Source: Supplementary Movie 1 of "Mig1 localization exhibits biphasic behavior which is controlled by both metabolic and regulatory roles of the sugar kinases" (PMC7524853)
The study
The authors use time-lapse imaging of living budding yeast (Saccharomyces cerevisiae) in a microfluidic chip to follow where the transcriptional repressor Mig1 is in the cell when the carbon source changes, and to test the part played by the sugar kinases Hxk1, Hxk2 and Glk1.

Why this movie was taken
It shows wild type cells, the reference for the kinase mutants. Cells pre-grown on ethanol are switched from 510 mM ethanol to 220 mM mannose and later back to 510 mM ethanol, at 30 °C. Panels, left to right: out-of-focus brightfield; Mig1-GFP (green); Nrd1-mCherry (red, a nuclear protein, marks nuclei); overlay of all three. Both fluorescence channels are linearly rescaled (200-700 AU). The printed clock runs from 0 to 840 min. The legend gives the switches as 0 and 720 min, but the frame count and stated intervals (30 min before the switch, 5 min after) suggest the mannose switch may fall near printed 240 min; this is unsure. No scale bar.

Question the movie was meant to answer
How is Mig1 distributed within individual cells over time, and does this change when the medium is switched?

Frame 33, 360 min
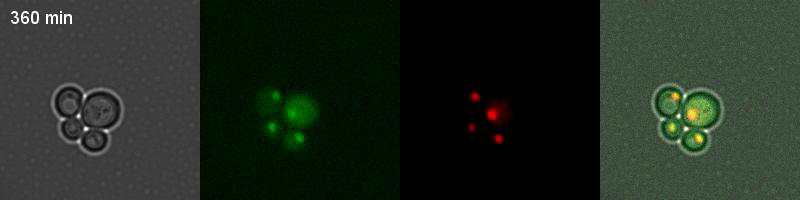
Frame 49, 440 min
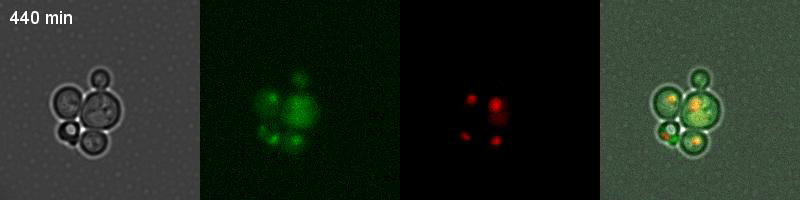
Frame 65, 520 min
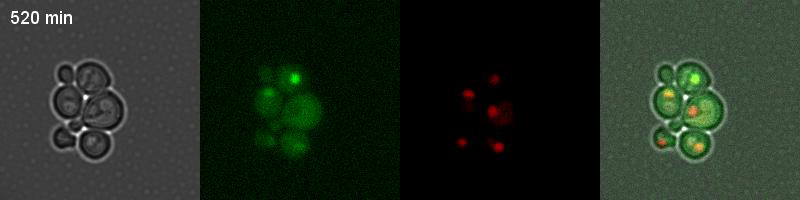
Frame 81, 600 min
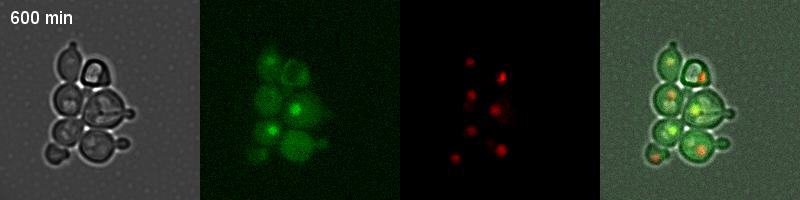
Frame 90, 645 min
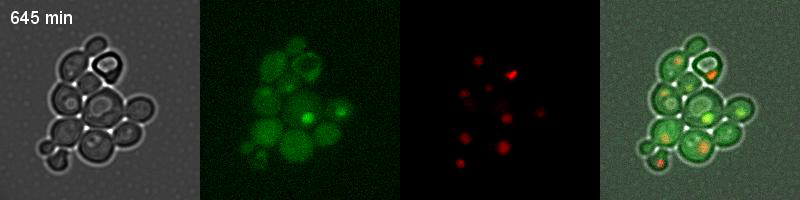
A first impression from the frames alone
Mig1 enters both sister nuclei within about 10 min of nuclear division. Seen: after nine nuclear divisions from 340 to 675 min both products hold Mig1 within about 10 min. The largest cell is diffuse with its nucleus at the neck at 635, then both products are enriched by 640 and strong at 655. Counter-evidence: the first division took place with Mig1 already nuclear, the upper daughter pulses at 640 without dividing, and a division near 720-730 lacks clear import. Inference: mitotic exit may bias import, perhaps through phosphatase activity (Cdc14 or Glc7), or exported Mig1 may recover when the nucleus rounds up. Pulses are common, so chance is possible.

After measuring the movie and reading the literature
Mig1 may re-enter sister nuclei after division
In one small yeast colony growing on mannose, the repressor Mig1 was found in both new nuclei within about 10 minutes in 6 of 7 measurable divisions, but Mig1 pulses are so frequent that a true link with division is suggested rather than shown.

The decisive tests are missing or borderline. There is no marker of mitotic exit, no second wild-type movie, and the test corrected for colony-wide pulsing gives p=0.05. What follows is a lead.

When ethanol-grown yeast meets mannose, Mig1 floods into every nucleus; hours later it settles into irregular pulses. The first reader noticed that both products of nuclear division fill with Mig1 soon after they part. I tracked nuclei with Nrd1-mCherry and measured Mig1 in each.

The clearest case is real: the largest cell is diffuse for half an hour, then its nucleus and its daughter's light up in the frame when they separate. Across eight divisions in the pulsing phase, both nuclei were enriched within ten minutes in six of seven scorable pairs. But a random ten-minute window catches a pulse 54% of the time, and only four of eight divisions are clean changes from off to on; three mothers had pulsed in the preceding 20 minutes and one missed the threshold.

Timing gives some support. At most two of eight mothers are enriched at any time from 25 to 5 minutes before separation, against seven of eight at +10 minutes; cells not dividing in those frames do not rise. Shifting traces in time gives p<=0.0004, and among five cells dividing close together the true division times rank first of 30 assignments. Against it, subtracting the other cells leaves three of eight changes negative, and dropping either of two divisions takes the corrected p to about 0.2. Sisters resemble each other for about 30 minutes (r=0.71 against -0.13 for non-sisters) and then not, as shared cytoplasm would predict.

Replication is weak: two of nine candidate divisions in Movie 2, one of them with Mig1 already enriched in the mother, and none of four in Movie 3, where Mig1 hardly pulses. Divisions near the ethanol return show no import, but all cells lose nuclear Mig1 then.

A statistical bias of pulses toward the minutes after division is about as likely as not. The cause is untested. Inferred sugar uptake rises toward mitotic exit (PMC9970877), which might quiet Snf1; nothing here bears on Cdc14 or Glc7. Sfp1 has a comparable minimum at nuclear division (PMC9658999), so the phenomenon would be a known kind. The source paper, in the passages and figures read, describes pulsing without aligning it to division. The older pulsing papers it cites could not be opened. Many wild-type traces with a mitotic-exit marker, scored blind, would settle it.

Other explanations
1) Chance coincidence of frequent pulses, about 0.25. For: 54% base rate, only 4 of 8 clean events. Against: p<=0.0004 uncorrected, rank 1 of 30 in the swap test.
2) Colony-wide rise in pulsing at about 640-700 min that coincides with a cluster of divisions, about 0.2. For: five of eight divisions lie there; other cells also rise around six of eight divisions ('others alone' positive); correction weakens to p=0.05. Against: non-sister correlation -0.13, swap test.
3) Passive emptying of a stretched nucleus and refilling, about 0.04 as sole cause. Against: the largest cell's trough starts 25-30 min earlier with a compact nucleus; Mig1 stays in the stretched nucleus at f28. One cell each.
4) Imaging artefact (focus, scaling, tracking), under 0.03. Signal coincides with Nrd1 in both nuclei while neighbours in the same frame are diffuse, background is steady.
Shared cytoplasm explains sister synchrony under any of 1, 2 or the best reading.

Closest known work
Nearest: PMC9658999 (opened by keyword): Sfp1, Tod6 and Dot6 localization in single cells aligned to karyokinesis; Sfp1 is minimal at karyokinesis and budding, with maxima in G1 and G2/M. Same: a nutrient-signalling factor with a minimum at nuclear division and recovery afterwards. Differs: TORC1/PKA targets; no Mig1/Snf1 passage came back. Left as new: only the possible extension to Mig1 pulses, and the sister synchrony.
PMC9970877 (opened by keyword): inferred glucose uptake and glycolytic flux rise toward mitotic exit; Snf1 only suggested, no Mig1 hit. Same timing, no Mig1.
PMC5895576 (opened by keyword): active Snf1 at the bud neck from bud emergence to cytokinesis; no Mig1 dynamics across division.
PMC7524853 (source, opened): pulsing without alignment to division.
PMC5460408 (opened by keyword): Mig1 single-cell responses; no cell-cycle analysis found.
PMC10120774, PMC4404321, PMC5602325: abstracts only; PP1 in mitotic exit, Mig1 variability, Mig1 clusters.
Dalal 2014 and Lin 2015, cited by the source for Mig1 pulsing, were not found by search; a cell-cycle test in them cannot be excluded.

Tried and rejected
Counting hits within 10 min was rejected as main evidence because of the 54% base rate. Automatic division detection gave false pairs (dead cell, vacuole glow) and missed true ones, so main-movie divisions were assigned by eye from red and brightfield with GFP visible alongside, not blind. The first two tracking runs broke at colony shifts; tracks were then seeded and stitched by hand. Divisions at f105-107 were dropped because nuclear Mig1 disappears everywhere near the ethanol return. The claim that Mig1 leaves the nucleus before every division was dropped: 3 of 8 mothers pulsed in the preceding 20 min.

